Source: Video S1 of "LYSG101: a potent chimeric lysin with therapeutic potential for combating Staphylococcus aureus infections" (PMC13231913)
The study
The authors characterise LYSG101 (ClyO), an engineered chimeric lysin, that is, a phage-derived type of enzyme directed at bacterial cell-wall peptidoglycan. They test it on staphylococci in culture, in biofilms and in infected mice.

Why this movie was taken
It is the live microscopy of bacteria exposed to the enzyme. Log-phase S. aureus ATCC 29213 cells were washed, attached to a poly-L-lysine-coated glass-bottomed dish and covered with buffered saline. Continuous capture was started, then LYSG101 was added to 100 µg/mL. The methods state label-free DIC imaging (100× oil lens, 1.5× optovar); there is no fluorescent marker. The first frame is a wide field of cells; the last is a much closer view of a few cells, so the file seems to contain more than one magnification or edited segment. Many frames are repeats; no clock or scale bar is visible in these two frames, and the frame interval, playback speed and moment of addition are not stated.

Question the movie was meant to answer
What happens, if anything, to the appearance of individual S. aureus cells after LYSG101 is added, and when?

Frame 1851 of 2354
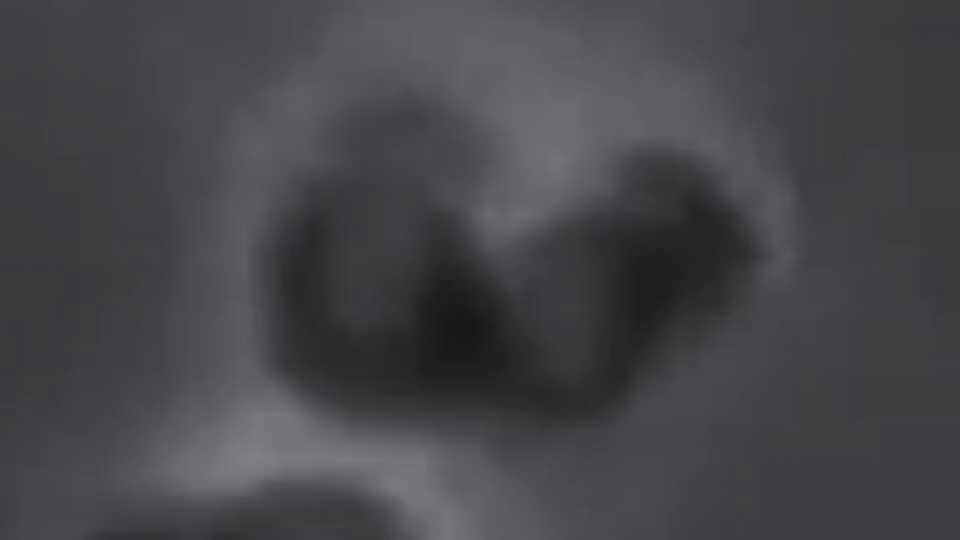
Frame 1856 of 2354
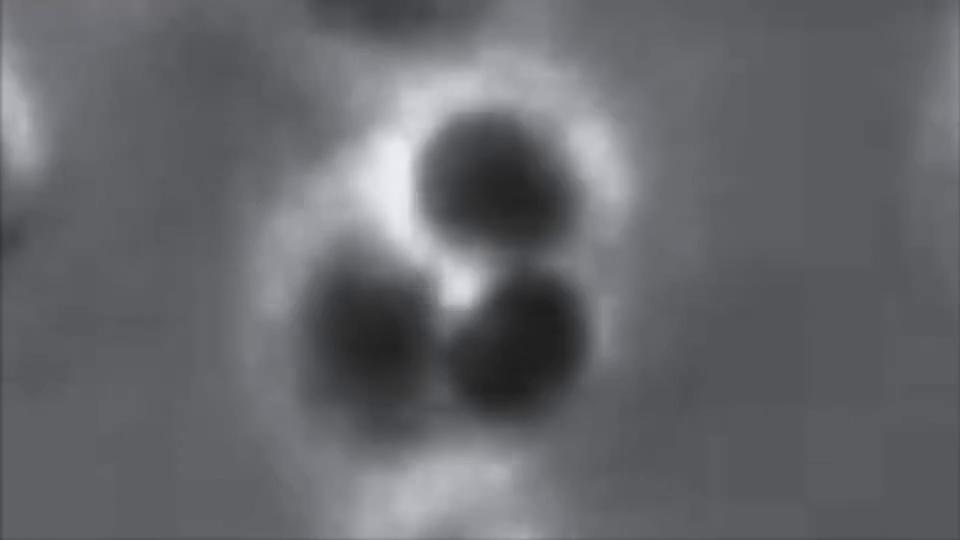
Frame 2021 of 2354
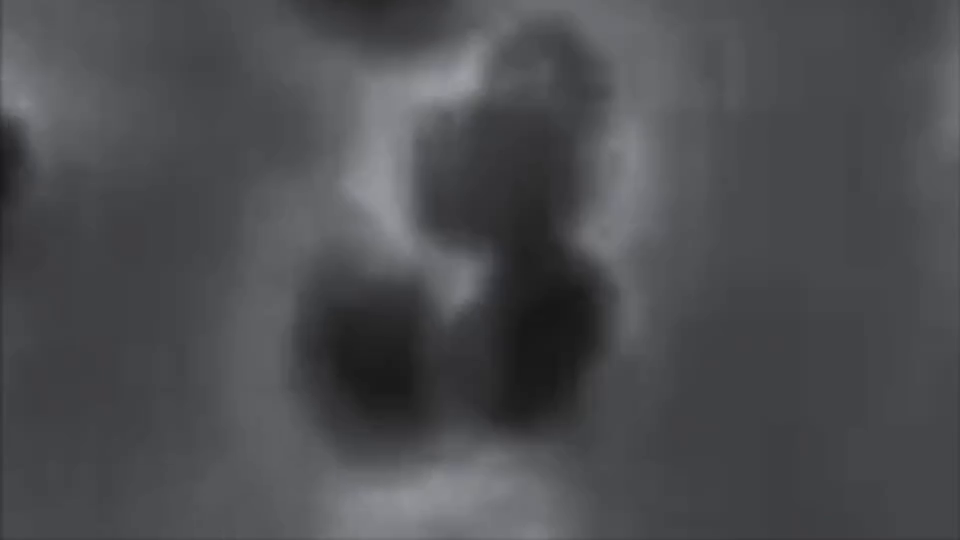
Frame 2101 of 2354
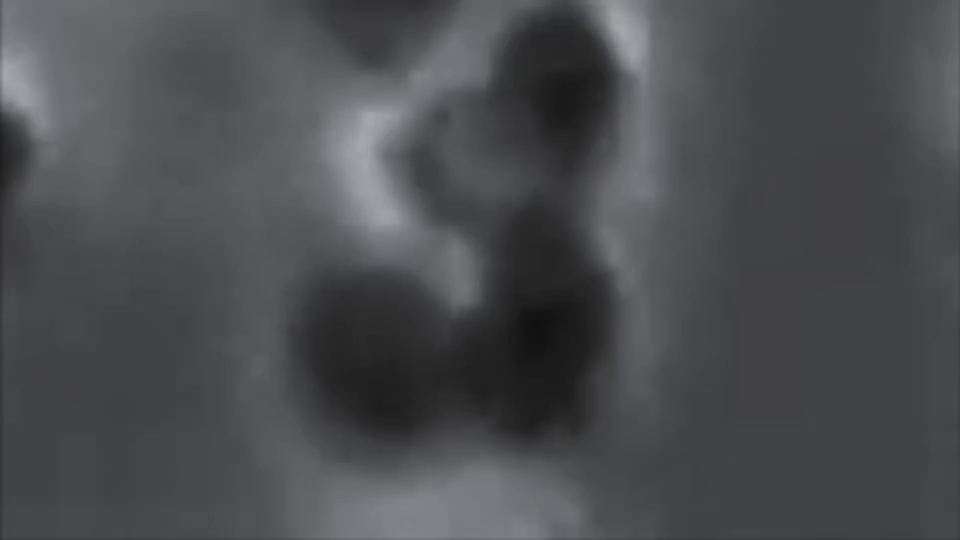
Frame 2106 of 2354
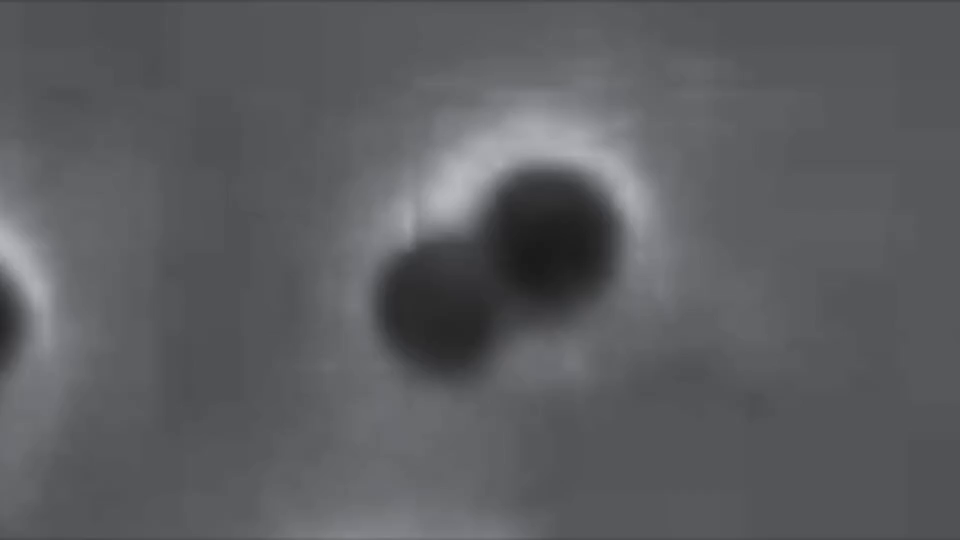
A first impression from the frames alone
Lobe starts as a pale-centred ring and fills while the parent coccus empties. Frames: near 2021 a lobe with a darker rim and pale centre appears on the outer side of the top sister. By 2082-2101 it is one of the densest bodies in view, while the parent is reduced to a grey rim around a light interior. The opposite changes in touching compartments argue against dimming or a shared focus shift. Knowledge: turgor can extrude membrane and cytoplasm through a wall gap. Inference: the bulge seems to form first and load with dense cytoplasm afterwards, leaving a slack wall shell. The pale-to-dense order is the unusual part. It may mean that watery cytosol passes before crowded material such as ribosomes or nucleoid, or that the lobe descends into focus.

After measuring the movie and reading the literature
Burst bacterium's bulge starts pale, then darkens
In one closely followed Staphylococcus cell burst by the enzyme, the bulge was pale when it popped out and turned dark over the next few seconds while the cell body faded, which may mean that a membrane pouch emerged and then filled with cell contents.

LYSG101 cuts the wall of S. aureus, and internal pressure pushes the cell out through the weak place. The question was whether the bulge on the top coccus of the trio starts pale and fills while its parent empties. The tests that would decide this, a z-stack and labels for cytoplasm, DNA and membrane, do not exist for this movie. The one transfer test possible, whether summed darkness is conserved, came out against simple transfer: lobe, neck and parent together rise from 3.8 to 6.5. Halo loss and non-linear contrast weaken that test both ways.

The appearance is real, in one cell. No lobe is visible at frame 2013; at 2021 there is a translucent one; until about 2049 it has a dark edge and a small pale spot; by 2061 it is dark. Lobe brightness falls from 110 to 83, 60 and 45 (2013, 2021, 2041, 2101). The parent's left interior rises from 52 to about 76, while touching sisters barely change. The wide view shows the same order, but it is the same recording, not a repeat. Matching to Fig 2 suggests that the lobe appears in about 0.8 s and darkens mainly over the next 2-3 s (inference).

The palest moment needs caution: frames 2017 and 2021 fit as mixtures of their neighbours, as blending or compression would give. The later darkening is not readily explained that way.

The order is common but not general. Three of six close-up lobes go clearly from grey to dark; one is unclear, one stays faint and one starts dark. The pale-centred ring occurs once. Of 62 new dark patches beside cells, 34 darkened further, 8 lightened and 20 changed little. Yet a median 81% of the drop was immediate, and patch darkening did not track neighbour fading (rho 0.11). That set includes debris and has no untreated control.

So a membrane pouch that emerges and then takes up cytoplasm is the best reading, at about 50%. A lobe settling into focus or thickening is a serious rival. Whether watery cytosol leaves before ribosomes or DNA is untested.

The paper says the envelope ruptures at one site and extrudes cytoplasm. The passages read, Fig 2 and the movie legend do not give the pale-to-dark order. The nearest result that I opened is close: cryo-tomography of endolysin-treated Listeria and Enterococcus led to a scheme of membrane protrusion first, filled by turgor second. What is left as new is a rough live timing in one S. aureus cell. A microscopy paper on exebacase (PMC10580946) was not opened and may narrow this further.

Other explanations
1. The lobe emerges out of focus and settles into focus, or thickens along the optical axis (about 30%). For: no z-stack; lobes in clips 3 and 5 first look faint and detached, then closer to the cell; sum not conserved. Against: the trio lobe has a sharp outline by 2029 while its interior still darkens, and the parent fades.
2. Blending, exposure or compression explains the pale start (about 12% as whole explanation, a likely contributor at 2017-2021). For: mixture fits; the pale spot lies where a bright halo had been. Against: darkening continues for seconds, and the wide view shows the same order, though from the same recording.
3. A separate cell or fragment drifts in (about 3%). Against: the lobe arises in place, joined to the parent, as the parent fades.
4. The lobe shrinks and concentrates its own contents (about 5%). For: apparent retraction by eye in clips 3 and 5, not measured. Against: the trio lobe does not visibly shrink.

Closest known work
Nearest: PMC9981463 (opened): endolysin on Listeria and Enterococcus; cryo-tomograms gave the order small membrane protrusion, then filling with cytosol by turgor while joined to the parent, then scission. Same order and proposed cause. Left as new: one S. aureus cell followed live, with a rough time of seconds, in buffer rather than osmoprotective medium; filling itself is not shown here.
PMC5589764 (opened): endolysin holes in B. subtilis, membrane protrusion, low-density ghost cells with largely intact wall; no filling kinetics in the passages read.
PMC3565739 (opened): theory and TEM of membrane bulging through lysin holes in Gram-positives; tabulates S. aureus/ClyS holes of 46-122 nm; no live filling in the passages read.
PMC8372035 (opened): fast bulging, then slower swelling in E. coli under beta-lactams; Gram-negative.
PMC10580946 (not opened; abstract opening only): exebacase lysis of S. aureus with microscopy, so overlap is unknown and could remove the remaining novelty.

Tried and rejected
A first lobe search chose patches that were dark at the end, which builds in later darkening; replaced by selection at onset. The conserved-darkness test failed. Exponential fits of lobe and parent were too poorly constrained to use. Whole-frame differences did not reveal camera cadence, so true frame rate is unknown. A first clip-to-field matching run returned nothing and was repeated in a check, where clips 1 and 3 were not timed because crop sizes did not match. Not run because calls ended: spot against rim, lobe retraction distance, the patch detector on frames before enzyme addition, and opening PMC10580946.

